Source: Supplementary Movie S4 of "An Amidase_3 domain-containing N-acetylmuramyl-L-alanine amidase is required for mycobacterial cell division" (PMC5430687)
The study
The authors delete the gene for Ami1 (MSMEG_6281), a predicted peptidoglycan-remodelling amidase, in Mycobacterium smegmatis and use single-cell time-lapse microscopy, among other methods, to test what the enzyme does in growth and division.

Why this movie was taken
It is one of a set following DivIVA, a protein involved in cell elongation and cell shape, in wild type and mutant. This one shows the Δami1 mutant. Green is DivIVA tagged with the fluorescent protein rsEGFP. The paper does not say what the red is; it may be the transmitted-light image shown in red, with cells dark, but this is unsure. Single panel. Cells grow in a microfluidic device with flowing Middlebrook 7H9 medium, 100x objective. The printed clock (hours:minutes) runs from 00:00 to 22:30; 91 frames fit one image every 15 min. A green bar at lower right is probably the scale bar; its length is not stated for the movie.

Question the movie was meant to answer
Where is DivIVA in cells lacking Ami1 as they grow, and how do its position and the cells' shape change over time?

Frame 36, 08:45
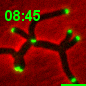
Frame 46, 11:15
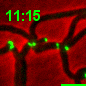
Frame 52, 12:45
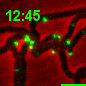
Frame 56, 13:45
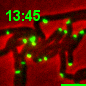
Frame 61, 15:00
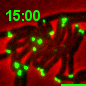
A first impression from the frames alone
Some sites resolve by sister poles sliding past each other on opposite flanks instead of folding into a V. Seen: the short transverse DivIVA band on the second arm (10:15-11:30) separates to opposite flanks. Afterwards the upper focus advances toward the fork beside the older bud while the lower one advances back toward the junction, so the two tips travel antiparallel. The first junction looks similar: one bud runs along the upper side of the second arm while the arm's blunt base emerges underneath in the opposite direction. Earlier sites (03:15, 06:15) instead produced both poles on the same convex side of a fold. Inference: there may be two geometries for an unresolved septum, a mirror type (same side, fork) and a point-symmetric type (opposite flanks, sliding past). The second may occur when both ends are held and folding is blocked; bars splitting across their tubes inside the packed mass at 16:45-17:15 would fit. This could explain why a simple one-sided split does not cover every site.

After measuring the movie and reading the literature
Stuck sister cells can sprout on opposite sides
In a mycobacterium lacking a cell-separating enzyme, two new growing ends sometimes leave one joint on opposite sides of the tube (6 sites counted in three movies, 2 of them in the movie studied), and because some of these cells were uncrowded, crowding is not required; whether the two cells were still joined could not be seen.

What cannot be settled comes first. The claim needs a wall or membrane stain to show that the sister cells are still joined and which cell owns each tip; none exists here, and my substitute (darkness along the tube) gave similar values for the mutant site and a wild-type site that had visibly separated.

Mycobacteria grow at their tips, marked by DivIVA. Without Ami1, septa often stay uncut and branches form there, as the paper reports. The first reader noticed that some sites send two tips to opposite sides of the tube. That is real. On the second arm one focus becomes two across the tube at 11:30; they part from 4.0 to 33.6 px in nine frames, on headings 171 degrees apart, each on a growing stub. The fork site beside it does the same more loosely, at 129 degrees. So 2 of 7-8 classifiable sites in this movie are opposite-flank; the rest are same-flank. The first junction is not a match, because its blunt base lacks DivIVA until about 12:45. The stubs start as a cross and turn antiparallel later, one beside an older bud.

S8 has two more such sites and S2 two, although one S2 pair starts hours apart. S5 shows none, and two S9 sites each make a single side tip. That is six sites in three of five mutant movies.

The proposed cause fares badly. S8's arms have a free outer end and the S2 cell is isolated, so holding both ends is not required. My own alternative, that bends give same-side pairs, also failed: bend angles were about 23, 50, 8, 8 and 83 degrees at same-flank sites and 8, 12, 38, 7 and 23 at opposite-flank sites. No rule for flank choice is established.

Two ordinary readings remain open. Wild-type sister poles also pass antiparallel after separating, so sliding is normal behaviour. And paired buds may be independent branches near a septum.

The paper already pictures opposite-side buds: arrowed in Fig. S6, visible in Fig. 5B, and on both sides of the cell in Fig. 2. It does not sort sites by flank or describe the DivIVA split in the passages I read. Zhou and others' work on M. smegmatis separation (PMC4999543) already describes hinged versus straight outcomes and asks about resistance to rotation. What is left is a small addition: one septal focus can split to opposite flanks, and confinement is not needed.

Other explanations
1) Completed division, then normal sliding of sisters (about 0.35). For: wild-type S3 pole pairs pass antiparallel, about (63,65)/(65,72) at frame 52 to (55,54)/(74,88) at frame 70. Against: perpendicular cross start and no resolved gap in the mutant, both weak.
2) Independent lateral branches near a septum (about 0.25). For: S2 pair hours apart; S9 single tips; Fig. S6 buds are slightly offset along the tube. Against: the arm's two foci arise from one focus in one frame interval.
3) Bending decides flank: bend before outgrowth, same-flank sites about 23, 50, 8, 8, 83 degrees; opposite-flank about 8 (arm), 12 and 38 (S8), 7 and 23 (S2); the groups overlap, fork not cleanly measurable (three-way junction). Not supported.
4) Later direction steered by neighbours: likely contributor at the arm; not sufficient for S8, where no neighbour lies alongside at first.
5) Tips of other tubes crossing: about 0.05, since foci arise in place and stubs lengthen from the arm.
6) Drift, duplicate frames or noise: rejected.
Rivals 1 and 2 overlap with the leading account, so these figures do not sum to one.

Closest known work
Nearest opened: the source PMC5430687: opposite-side buds already pictured in the same mutant, DivIVA-marked septal branching stated. Left as new: one septal focus splitting to opposite flanks, the later antiparallel course, and evidence that confinement is not needed. PMC4999543 (opened): wild-type M. smegmatis daughters separate by V-snapping on a hinge or straight, and the authors ask whether straight separation arises when torque cannot overcome resistance to rotation; same idea of outcomes set by resistance, but for completed separation. PMC7064781 (opened): M. tuberculosis lacking RipA, or RipA and Ami1, is multiseptate and branched; no flank geometry. PMC3438161 (opened): V-snapping. PMC2818839 and PMC5856753 (abstract openings only): E. coli daughters slide side by side; polar adhesion drives daughter rearrangement.

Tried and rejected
Confinement as a requirement: contradicted by S8 and S2. Bending as the rule, which I favoured by eye in my first version: measured, groups overlap, dropped. Darkness along the arm as a test of attachment: uninformative. First junction as a matched pair and late packed-mass bars: not supported. Automated arm-width profile: contaminated by neighbouring tubes, used only qualitatively.

